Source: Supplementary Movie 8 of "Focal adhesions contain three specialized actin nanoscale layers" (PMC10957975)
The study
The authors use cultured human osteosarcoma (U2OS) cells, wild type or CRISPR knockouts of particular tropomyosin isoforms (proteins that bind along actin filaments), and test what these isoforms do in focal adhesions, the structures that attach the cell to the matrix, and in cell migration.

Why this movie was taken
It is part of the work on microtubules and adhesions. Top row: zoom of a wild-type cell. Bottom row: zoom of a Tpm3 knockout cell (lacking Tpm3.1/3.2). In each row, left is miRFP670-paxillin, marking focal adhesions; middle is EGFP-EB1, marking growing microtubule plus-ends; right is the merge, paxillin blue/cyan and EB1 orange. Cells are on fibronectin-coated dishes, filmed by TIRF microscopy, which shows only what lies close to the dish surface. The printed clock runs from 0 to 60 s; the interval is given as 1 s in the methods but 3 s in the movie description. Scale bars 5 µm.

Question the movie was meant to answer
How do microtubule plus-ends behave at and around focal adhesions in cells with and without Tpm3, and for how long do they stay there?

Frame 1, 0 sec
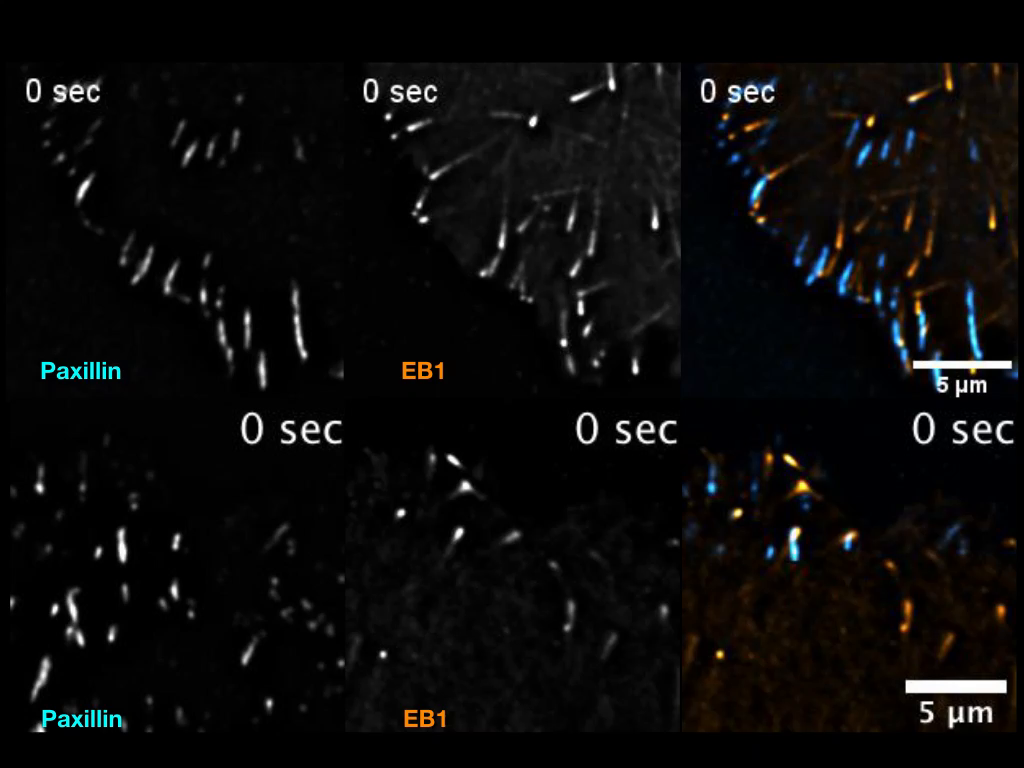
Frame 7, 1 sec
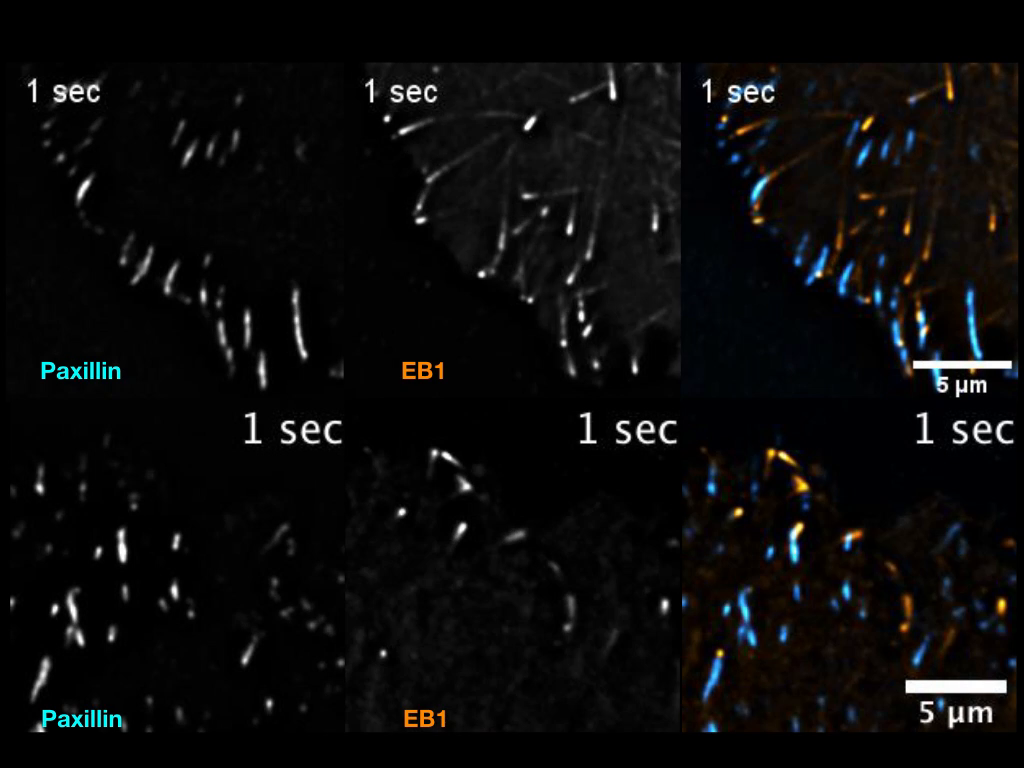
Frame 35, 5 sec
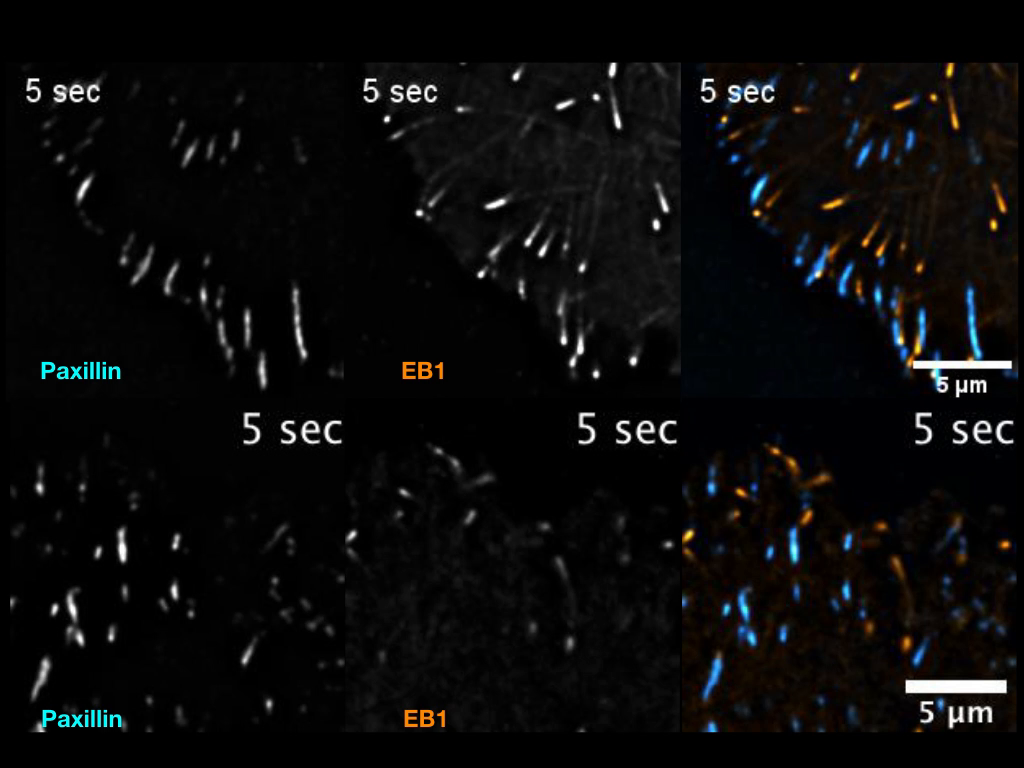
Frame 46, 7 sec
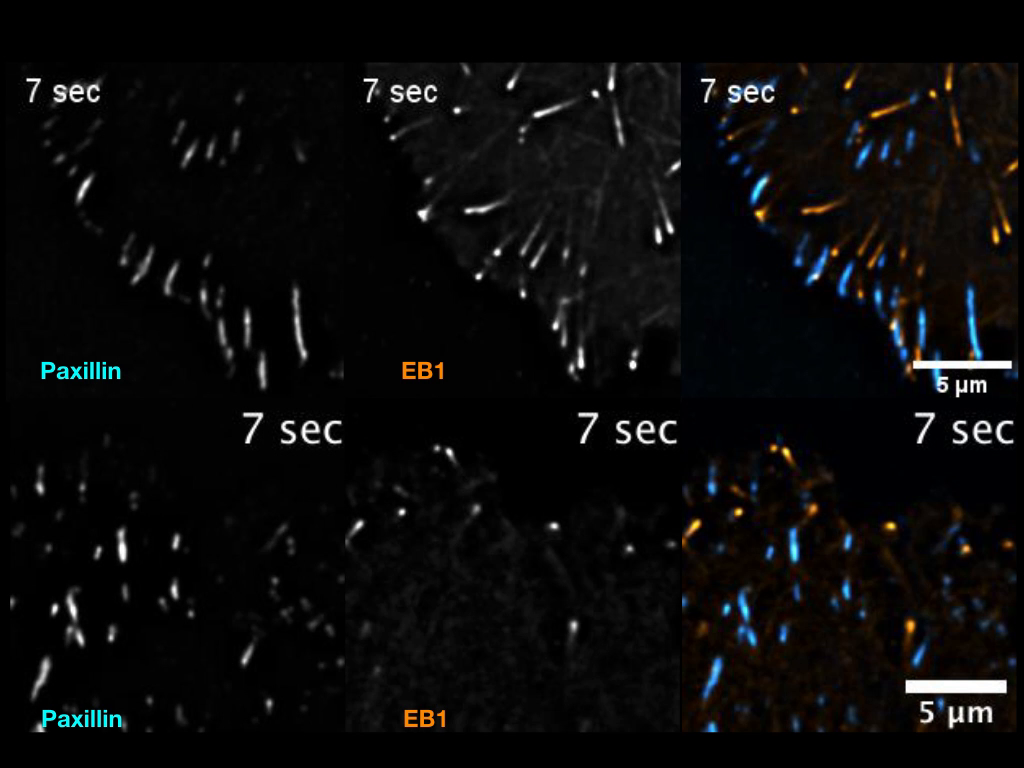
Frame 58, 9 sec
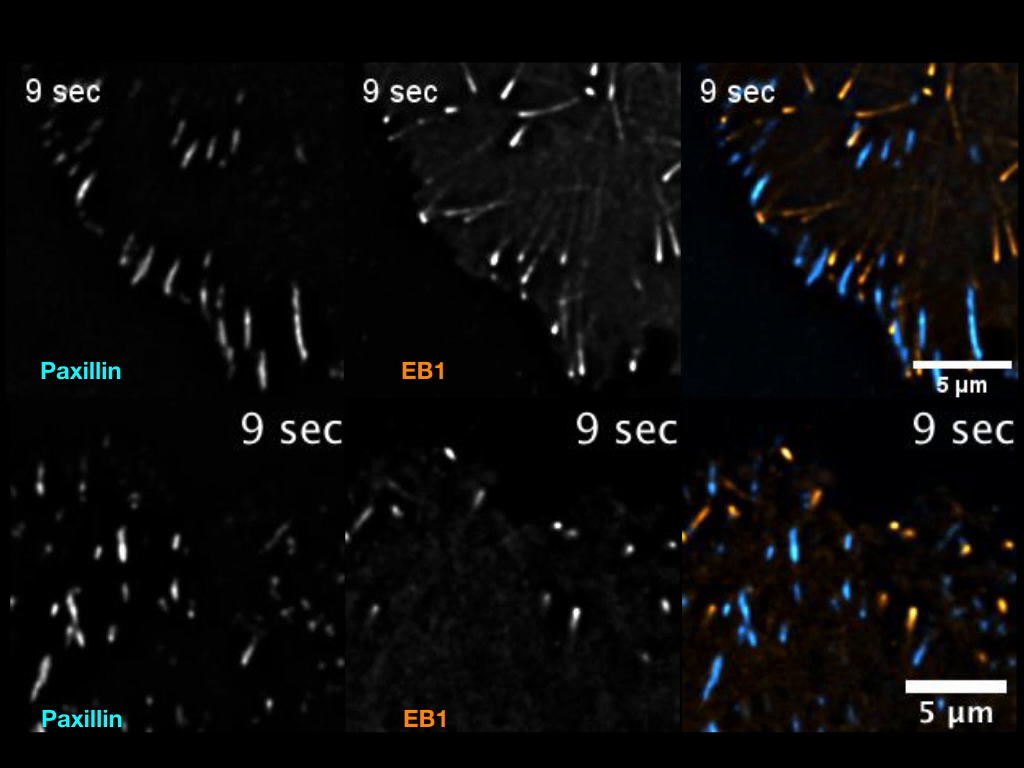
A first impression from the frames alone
Losing Tpm3 may change where tips slow rather than whether they slow. Frames: wild-type comets run fast in the interior and become compact, nearly fixed spots at adhesion ends. Knockout tips run along or off several adhesions (0-5, 17-34 and 38-41 s), yet others stand nearly still at the margin or inside the protrusion without bright paxillin. The earlier rough count agrees: about half of wild-type steps away from paxillin are fast against a fifth beside it, while knockout steps are slow in both places. Inference: Tpm3 filaments may make adhesions the preferred slowing site, for example by organising KANK/CLASP-type complexes there, and without them slowing may spread over the cortex. That differs from a simple loss of capture. Caveats: one region per genotype, weak knockout EB1, and wild-type adhesions that lie at the edge.

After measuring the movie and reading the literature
Tip slowing follows edge distance in two cells
In the one normal cell and one Tpm3-lacking cell filmed here, growing microtubule tips are slowest close to the cell edge in both, so the apparent loss of slowing at adhesions cannot be separated from where each cell keeps its adhesions.

A microtubule tip that reaches the cell edge has little room to grow, and protein complexes at the cortex can hold its growth slow there. The first reader saw wild-type (WT) comets run fast inside and stop at adhesions, while Tpm3-knockout (KO) tips seemed slow everywhere, and proposed that Tpm3 makes adhesions the slowing site. The movie holds one region of one cell per genotype, and almost no KO tips beside adhesions near the edge, so that claim cannot be properly tested here.

I tracked EB1 tips through 61 one-second images. The WT half is real: 0.10 um/s and 19% fast beside bright paxillin (57 tracks), 0.19 um/s and 41% fast elsewhere. The KO half is not as described: tips beside bright paxillin are faster (0.25 um/s, 17 tracks) than tips elsewhere (0.13 um/s, 64 tracks).

The regions differ in layout. WT adhesions hug the margin; most filmed KO adhesions lie inside, in keeping with the paper's report of central adhesions. Within 0.5 um of the edge 81% of WT windows (54 tracks) and 70% of KO windows (28 tracks) are slow, and WT tips there are as slow away from adhesions as beside them. Beyond 4 um, 8% and 17% are slow.

With edge distance in the fit, the WT adhesion effect shrinks from -0.081 to -0.022 um/s and the genotype difference from -0.176 to -0.076, both intervals now including zero. Counting dim adhesions takes that difference to about -0.02. A strong planted KO effect was recovered; a moderate one would be missed.

Several results go the other way. A small WT adhesion effect survives the lower paxillin threshold, and WT tips 1-2 um from the edge are slower beside adhesions. KO has more slow windows than WT at 0.5-1 um and 2-4 um from the edge (+0.217 and +0.323, intervals above zero). Of 85 slow KO windows beyond 1 um, 35 come from one patch visited by four tracks, beside a dim paxillin spot; dropping it, a post hoc choice, reduces that excess to +0.046 [-0.065,0.162]. The 0.5-1 um excess remains unexplained.

The source paper plots shorter EB1 residence at adhesions in KO cells and already proposes that Tpm3.2 stabilises KANK and ACF7 there, with ELKS and CLASP2 diffuse in its absence. I found no speed map or edge control. KANK1-talin-dependent margin slowing is published in HeLa cells (PMC4995097).

I judge the contrast to be mostly a consequence of where adhesions sit (about 65%). What causes the slowing was not tested.

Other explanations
(a) Tpm3 makes adhesions the preferred slowing site; its loss spreads slowing over the cortex. For: raw interaction; excess slow KO windows >1 um from the edge (+0.135 [0.002,0.281]), at 2-4 um and at 0.5-1 um; diffuse ELKS, CLASP2 and KANK in the paper. Against: interaction not distinguishable from zero after edge adjustment; the >1 um excess falls to +0.046 [-0.065,0.162] when one patch (4 tracks) is removed, a post hoc exclusion that does not touch the 0.5-1 um excess. About 15%.
(b) Tips stop at dim adhesions missed by eye or threshold in KO. For: the pause patch lies beside dim paxillin; the lower threshold turns the KO adjusted effect from +0.054 to -0.023. Against: both intervals span 0, and paxillin at slow v fast sites was not obtained. About 35% as a contributor, not exclusive.
(c) Weak KO EB1 gives false slow tracks. For: median brightness 61 v 94. Against: a common brightness range gives the same picture and the three main pause tracks are bright (99-133). About 15% as a main cause.
(d) TIRF geometry selects which interior tips are seen. Not testable here.

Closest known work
Nearest: PMC4995097 (Bouchet 2016 eLife; passages opened). HeLa plus ends grow about 2.5-fold slower in the 3 um margin than in the centre; breaking KANK1-talin speeds margin growth and turns tips parallel to the edge (talin rescue 3-fold v mutant 1.5-fold). Same: slowing measured against the edge. Differs: KANK/talin rather than Tpm3. My own edge/centre ratio failed to compute, so the two are not compared number for number. It cites van der Vaart 2013 (not opened).
PMC10957975 (source, opened): residence time and KANK/ACF7 mechanism; no speed map found.
PMC6698575 (3T3 EB3 tracking; passages opened): growth nearly uniform across the cytoplasm, so edge slowing is not universal.
PMC11217342 (optogenetic KANK1; abstract opening only): not a tropomyosin test.
One search for Tpm3 and EB1 returned no other speed study. Left as new: only the observation that one KO region keeps edge slowing.

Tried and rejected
Duplicate EB1 images as the source of alternating 1 s steps: none found; I infer detection jitter and used 4 s windows. First KO masks mishandled the protrusion top; rebuilt with a time-varying edge, same conclusion. Near = 0.5 um, stricter detection and other paxillin thresholds: adjusted genotype difference always spans zero (-0.073 to +0.003). Restricting to <3 um from the edge: 0.002 [-0.126,0.082], but some resamples held no near-adhesion KO track, so the raw KO interval failed. Slow-fraction versions of the adjusted difference also span zero (+0.104 [-0.164,0.340]). Not obtained, as checks stopped on script errors: variance split of edge v adhesion distance, paxillin at slow v fast sites, edge/centre ratios, slow fraction by brightness bin. Movie 7 was not tracked.

